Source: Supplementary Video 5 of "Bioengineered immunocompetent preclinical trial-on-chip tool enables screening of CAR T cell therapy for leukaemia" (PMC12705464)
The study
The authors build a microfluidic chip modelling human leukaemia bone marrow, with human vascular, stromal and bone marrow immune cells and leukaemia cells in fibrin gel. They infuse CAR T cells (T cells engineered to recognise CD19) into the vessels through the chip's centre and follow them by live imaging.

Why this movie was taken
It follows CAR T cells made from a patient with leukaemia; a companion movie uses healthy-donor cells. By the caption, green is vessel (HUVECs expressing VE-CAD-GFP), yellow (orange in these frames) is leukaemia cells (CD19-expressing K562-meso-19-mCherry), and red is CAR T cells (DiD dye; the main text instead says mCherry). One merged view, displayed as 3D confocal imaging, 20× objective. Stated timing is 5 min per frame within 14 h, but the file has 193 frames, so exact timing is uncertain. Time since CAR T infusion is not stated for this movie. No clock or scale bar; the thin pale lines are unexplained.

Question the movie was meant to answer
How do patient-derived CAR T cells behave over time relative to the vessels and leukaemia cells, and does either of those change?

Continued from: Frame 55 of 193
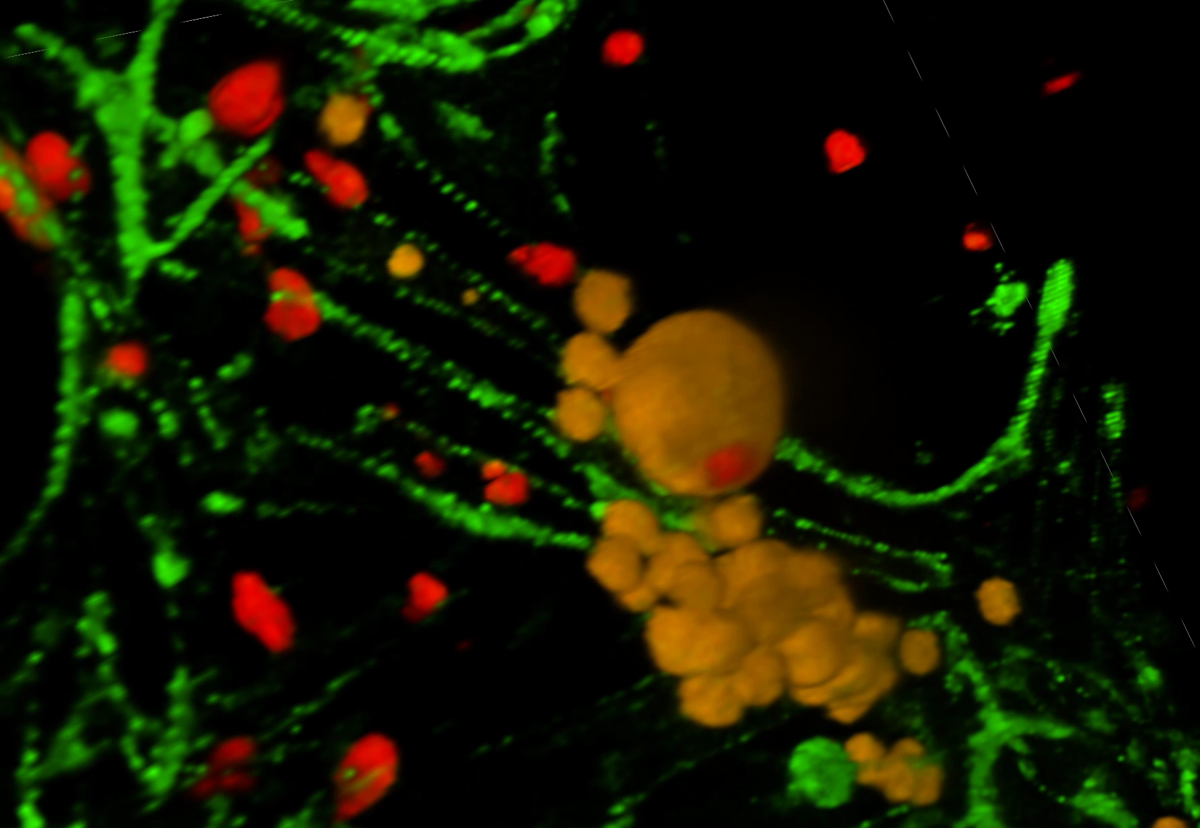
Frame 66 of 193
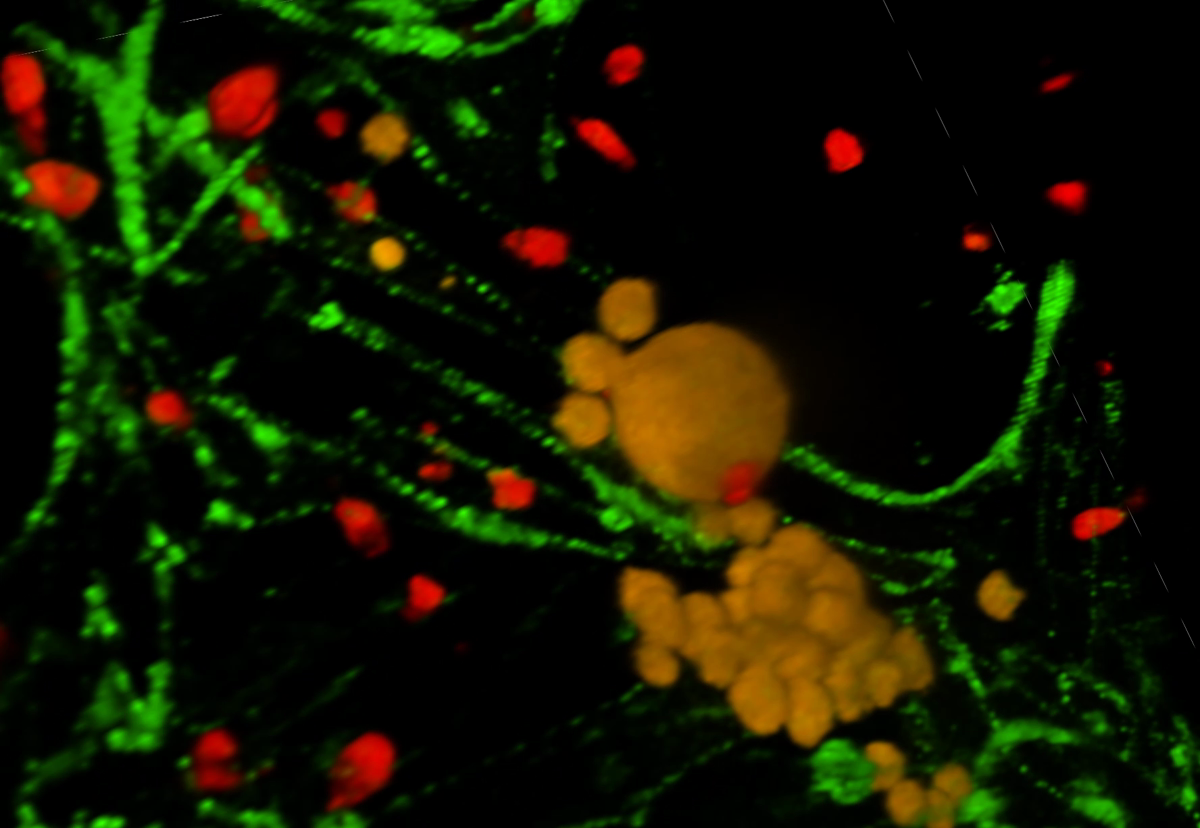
The CAR T cells keep using the fork in both directions. The cell that had turned back at the middle strand retreats along the side branch, passes behind or across the main trunk, and slows against the next strand, away from the leukaemia. As it goes, another emerges below the fork, stretches quickly through the lower strand, then shortens and slows on its clump side. The shared route therefore forks: an earlier cell continued down to the endothelial web, but this one bends toward the leukaemia. Probably matrix gaps set the path more than a strong leukaemia-derived gradient.

Beyond the curved strand, a newcomer runs fast and then creeps toward the outlying leukaemia cell, which turns angular before any visible contact, so CAR T attack is unproven.

The clump pulls away from the strand ends and opens a gap below the giant, probably through weak cohesion or matrix strain. The giant stays intact, its CAR T cell lodged where it meets a small leukaemia cell. Still no clear killing. The vessel trunk holds while fine strands below the fork rearrange.

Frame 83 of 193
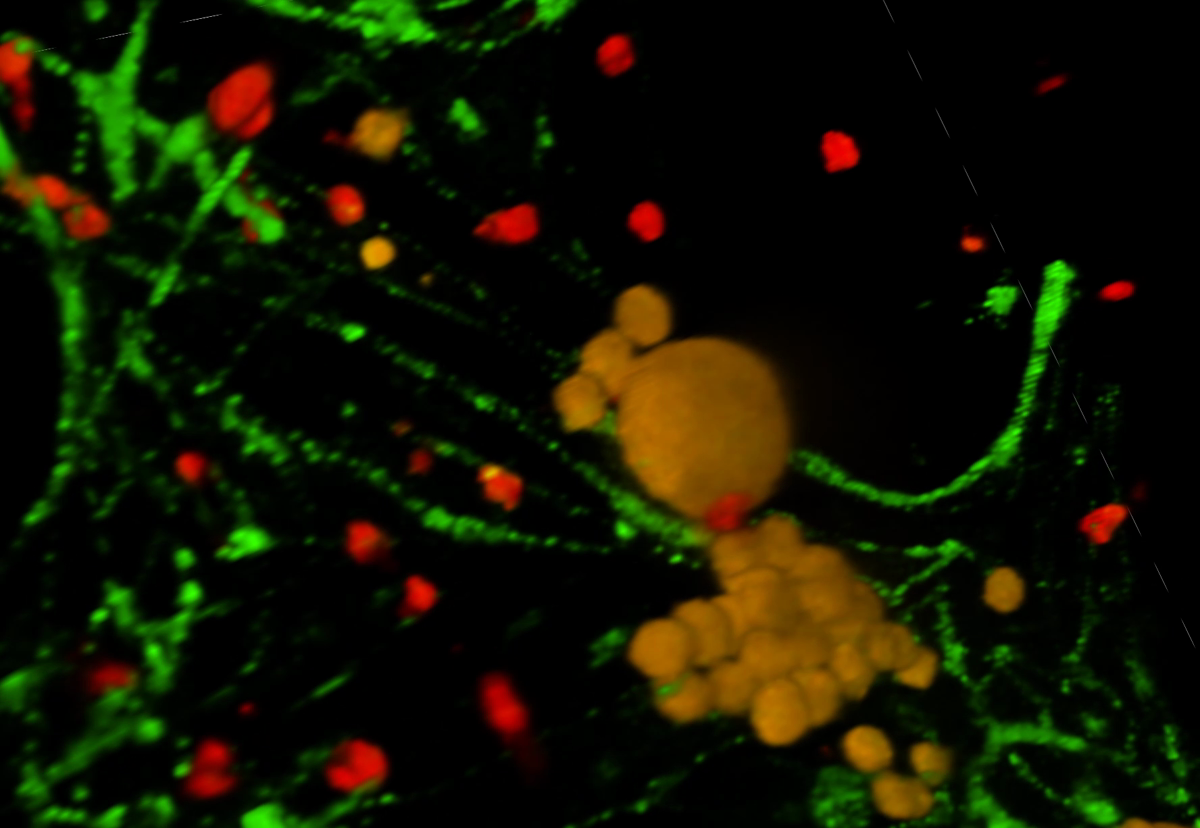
The CAR T cells mix long runs with pauses, and the most striking run ignores the leukaemia. A cell emerges beside the trunk, crosses the upper, middle and lower strands in about four frames, covering two to three leukaemia-cell diameters per frame, then slows and elongates in the fibrin short of the clump. Strands of endothelium therefore hardly delay it, perhaps because it passes above or below them in depth. Others park: one above the giant probably drops quickly toward its small companions, rounds up and stays just clear of them, and another dashes to the outer tip of the curved strand and stalls. Stalling without visible target contact suggests adhesion to stroma or matrix, or fatigue, rather than CD19-driven arrest.

Near the trunk, a small DiD-labelled body, which came away from a large CAR T-labelled body beside the trunk, sends a thin process onto a lone leukaemia cell. It may be a small CAR T cell or a shed piece of one; its target survives so far. The outlying leukaemia cell is smooth again, so its angular shape was reversible and not early death. The tail spheres regroup and separate at cell size, which argues against blebbing. The clump closes its gap against the giant's lodged CAR T cell, and the giant keeps its size. VE-cadherin signal at the trunk's base has just broken, but whether that junction loss lasts is unclear.

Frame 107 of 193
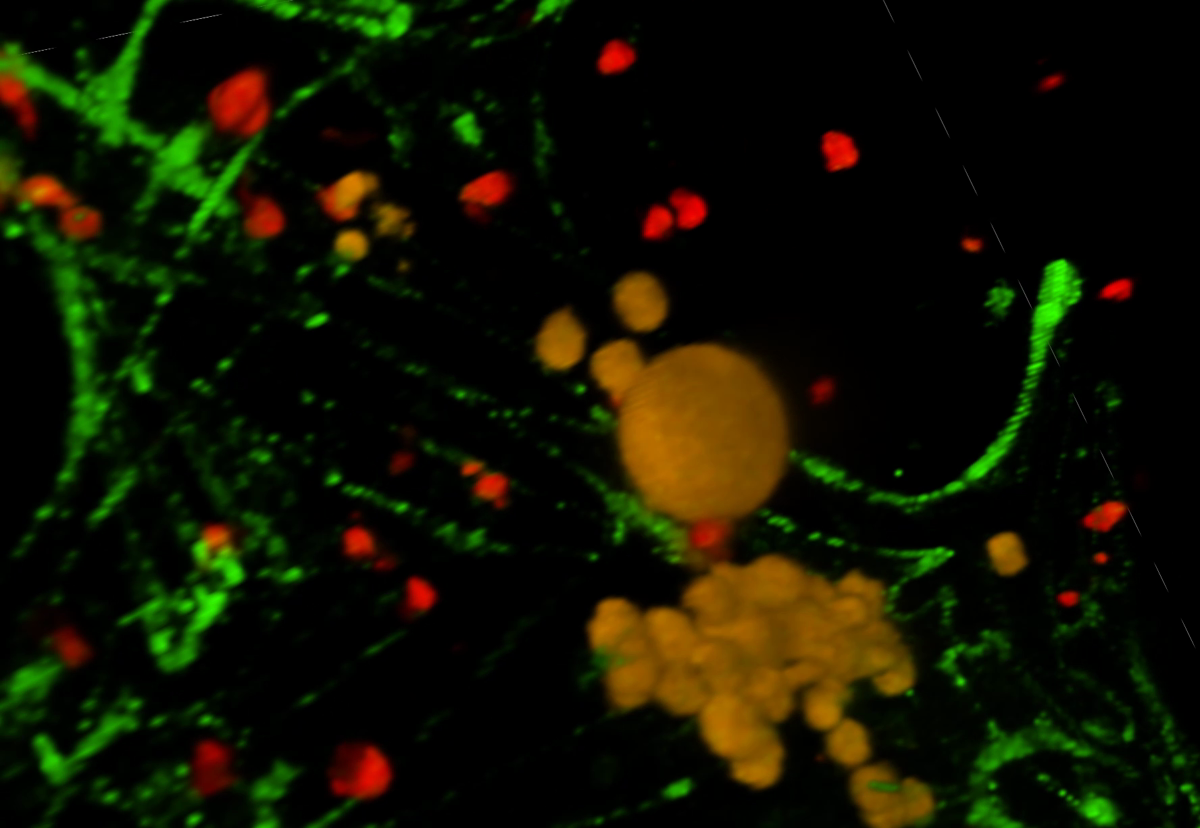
The CAR T cells now give the strongest hint of killing so far, but the killer is uncertain. The lone leukaemia cell near the trunk is whole, then in several pieces one frame later. A small, dim DiD body had kept a thin process on it for some 25 frames, and a larger CAR T cell slid over it about nine frames before the break. Its remnant then moves against another resident CAR T cell, which had not touched it before. Delayed apoptosis after synapse formation and granzyme delivery would fit. However, a companion above the giant also broke into pieces and was round again within about four frames with no visible CAR T contact, so reversible blebbing or division remains possible.

The cell that slid over it is probably one that had just run from the trunk's side branch deep into the fibrin, turned, and come back along nearly the same path. The fast runner near the clump simply carries on past it and out of view, whereas a newcomer in the open matrix turns back and joins a resident; division could also make that pair.

The CAR T cell lodged below the giant keeps hold of one leukaemia cell as the clump pulls away. That cell is now barely visible, through lysis or a shift in depth, while the giant persists. The middle and lower endothelial strands become patchier faster than the network as a whole, suggesting junction remodelling or retraction, but the trunk holds.

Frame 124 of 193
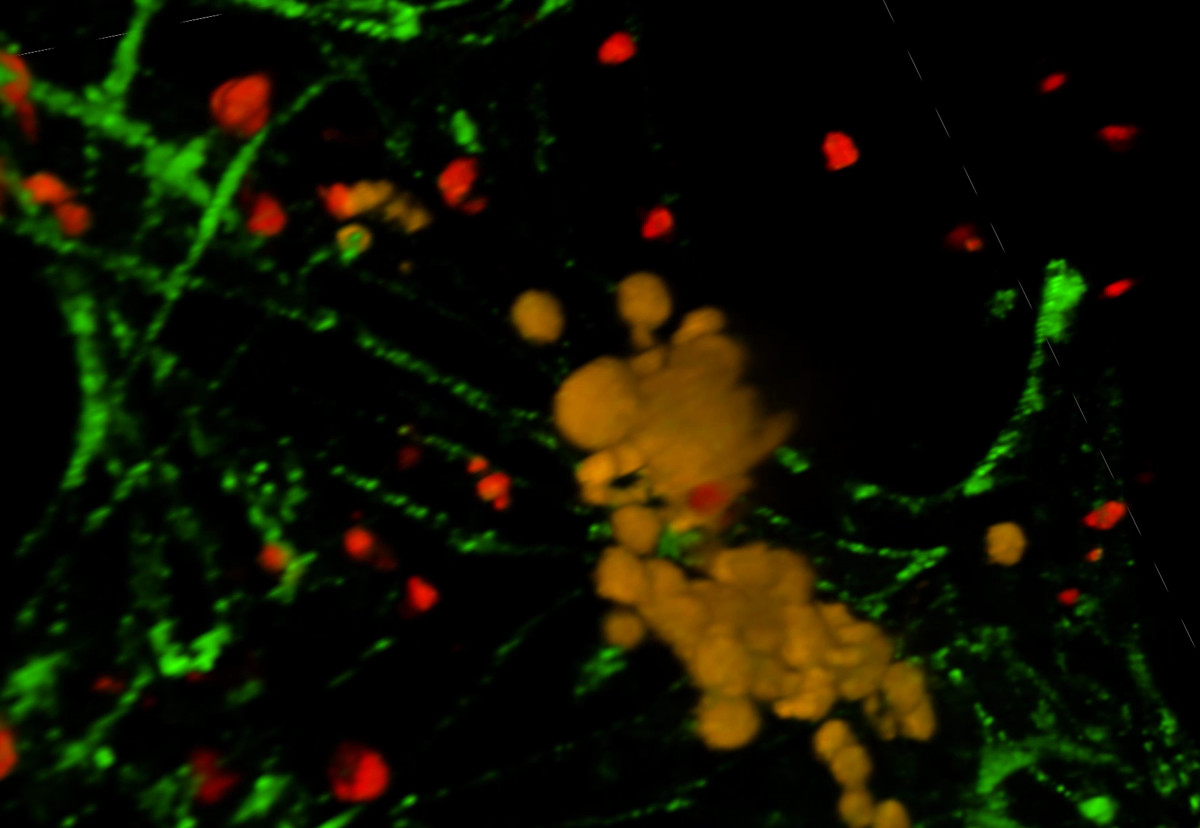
The giant leukaemia cell, stable all movie, now loses its smooth surface abruptly. It stays round until blebs or lobes erupt around much of it within about three frames, and soon one side bulges into a large sphere while the other turns jagged. CAR T contact is not needed to explain this: in the companion movie with healthy-donor cells, a similar giant leukaemia cell erupts into lobes just as quickly with no CAR T cell visible beside it. Multipolar division of a polyploid cell, or contraction of an unstable cortex, is therefore at least as plausible as delayed granzyme-driven apoptosis, although here a CAR T cell stays lodged at its lower edge and another is wedged between it and a companion. The body keeps its mCherry, arguing against complete lysis so far.

A third CAR T cell, hovering near the giant's free side without visibly touching it, drifts away before the eruption begins. It then elongates and runs to the curved strand's tip as the lobes spread, so it is an unlikely killer. One of the paired cells also ran off, favouring an encounter over division.

Near the trunk, the broken leukaemia cell remains in pieces, strengthening the case for death. The clump persists, its cells now stretching toward the giant, while the curved strand's VE-cadherin becomes patchier.

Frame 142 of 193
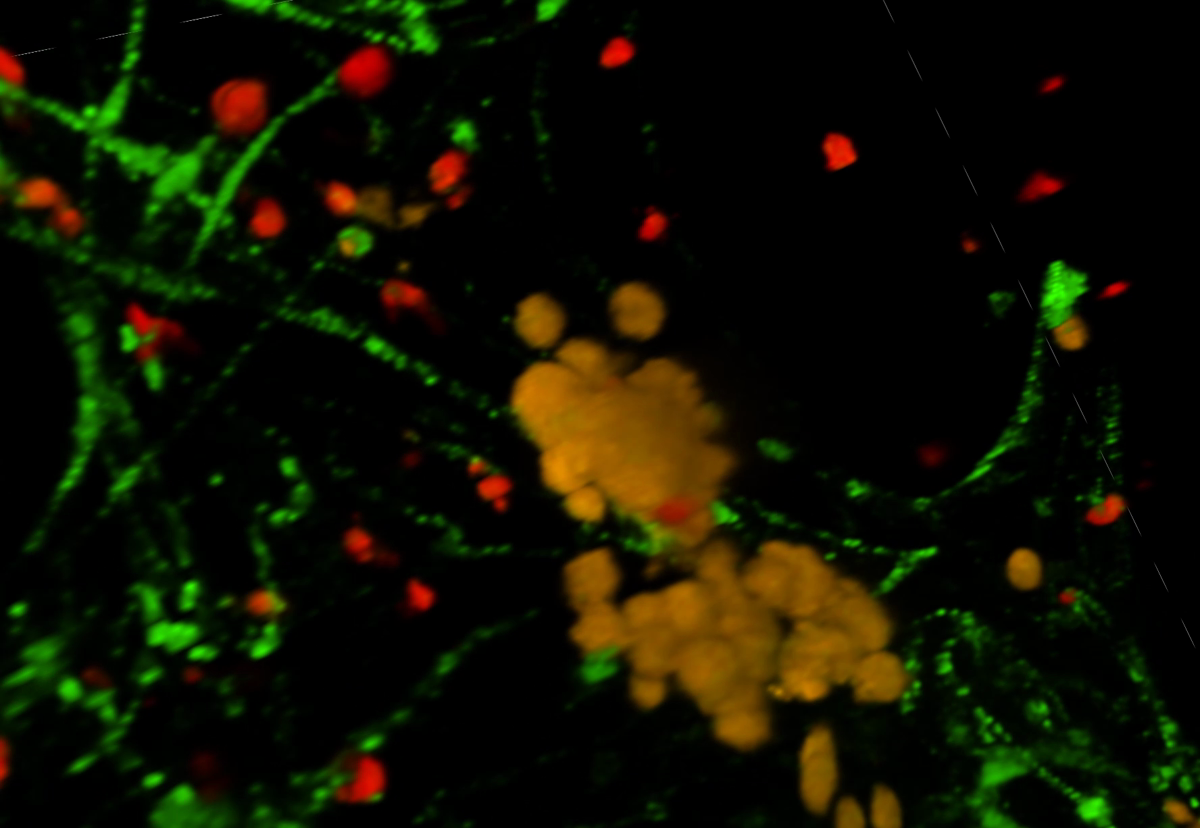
The giant leukaemia cell survives its surface upheaval so far. Its jagged protrusions draw in and rounded lobes gather over a still mCherry-rich body, with the CAR T cell lodged at its lower edge throughout. That weakens my reading of granzyme-driven apoptosis; reversible blebbing, division, or neighbouring leukaemia cells crowding its surface fit as well. The small target under that CAR T cell is plainly visible again, so its earlier fading was probably a depth change, not lysis.

By contrast, the broken leukaemia cell near the trunk loses mCherry from its remnants, which supports death. A cell at the clump's lower edge turns bright and granular, perhaps dying, without a visible CAR T partner.

Search continues: a CAR T cell arriving by the trunk quickly passes those remnants and slows at the middle strand. Another reaches the curved strand's tip, then turns back and settles. A leukaemia cell emerges at that tip, probably from another depth. The trunk holds.

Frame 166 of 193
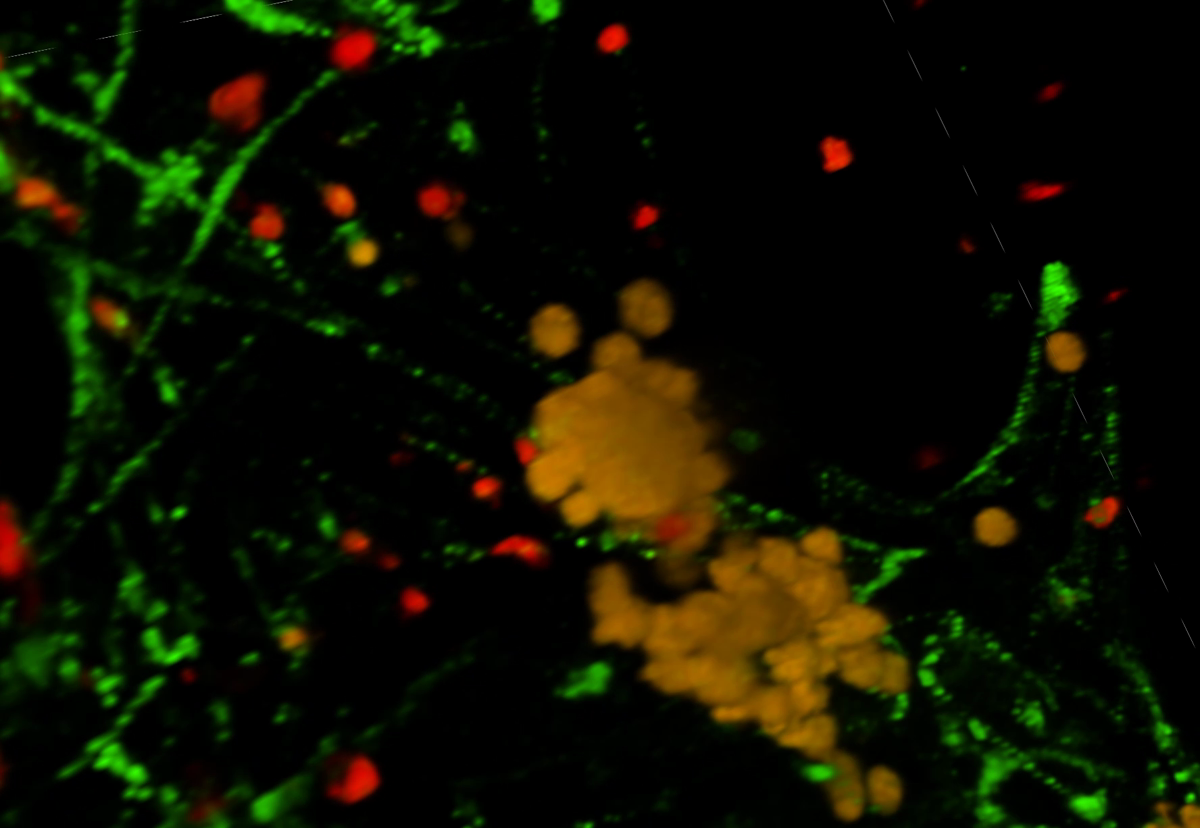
A CAR T cell now makes a sustained approach to the giant leukaemia cell. The one at the middle endothelial strand creeps along it, then moves about twice as fast in the second half of the interval, a dim process reaching ahead of it, and presses against the giant's trunk-facing flank. It probably used the strand as a guide, though a leukaemia-derived cue could contribute. Another enters near the trunk and runs quickly toward the gap between giant and clump, then stops short and stays elongated, so nearness still does not ensure engagement.

The giant keeps a ring of rounded lobes and its mCherry, making rapid lysis unlikely. A companion above it breaks into lobes and rounds up again, without a CAR T cell visibly attached, which fits reversible blebbing. By contrast, the remnants near the trunk shrink and fade until only a dim piece lies beside a CAR T cell, strengthening the case for death there. The clump becomes more finely lobed at its lower side without visible CAR T contact, so division, blebbing or death remain possible.

VE-cadherin signal barely changes now, along the trunk as elsewhere, so the sparse, dotted look of the middle strand built up earlier. The whole network has lost about four fifths of its signal since the start along the same smooth curve as in the companion movie, which points mainly to GFP bleaching rather than to junctions opening under these CAR T cells.

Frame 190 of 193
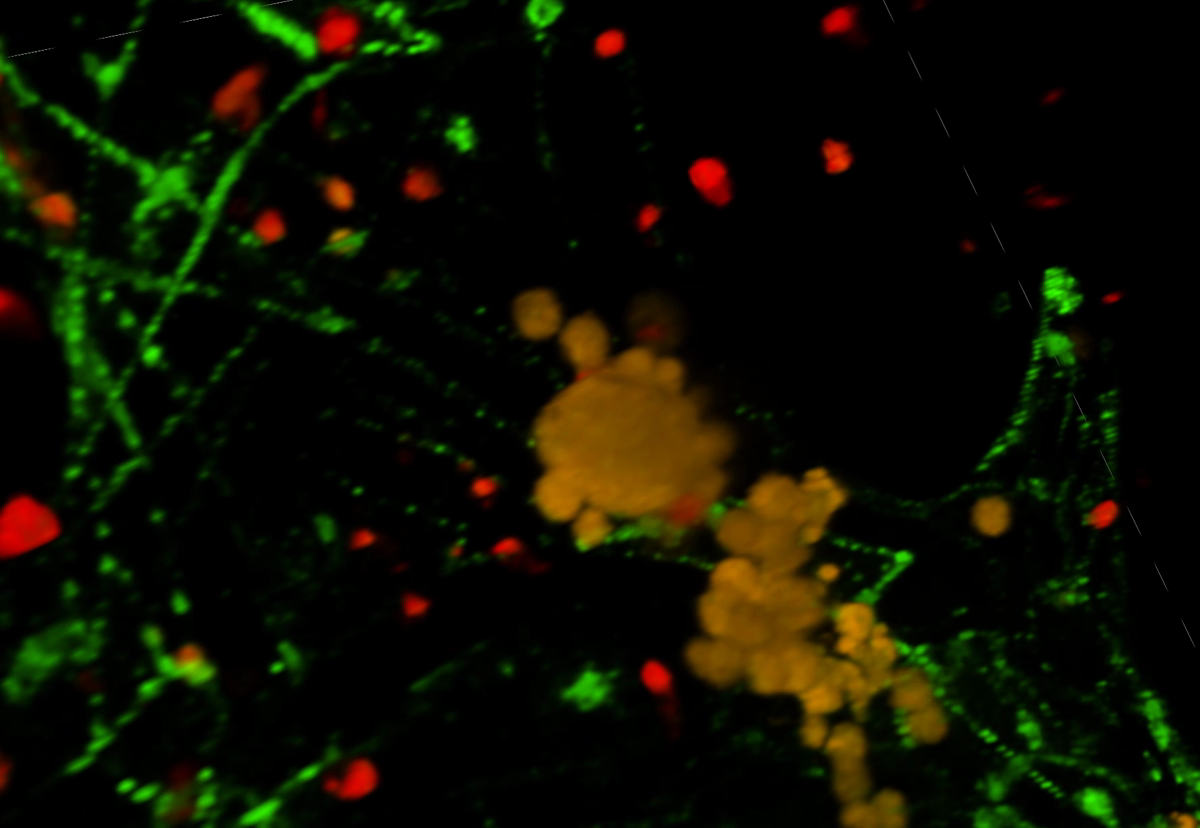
The leukaemia clump now looks to be dying in part. Its lower outer side breaks into bright beads smaller than whole K562 cells, the change spreads to the upper tip, and the clump narrows into loosely joined lobes as its free arm draws in, losing about a fifth of its projected area while the remaining cells stay as bright. Persistence and spread favour apoptotic fragmentation over the reversible blebbing seen earlier. No CAR T cell is visible there; killers hidden inside, secreted cytokines or culture stress are all possible. A clump in the healthy-donor movie also turns lobed late, with only one CAR T cell visible at its edge, so this need not be special to the patient's cells.

The CAR T cell on the giant's trunk-facing flank does not settle. It slips behind a lower lobe, shows again at the giant's underside, and then crawls steadily away with a dim process extending ahead, so it searched this target's surface and left it intact. A different CAR T signal brightens in the cleft between giant and companion, probably the one that has been wedged there, mostly hidden, for much of the movie. The giant keeps its lobes, mCherry and lodged CAR T cell.

A second companion dims before a CAR T cell overlaps it, and the leukaemia cell at the curved strand's tip also fades; mCherry leakage or depth change could explain both. Large CAR T cells still arrive, one running down the trunk and out of view. The endothelial trunk and curved strand persist.

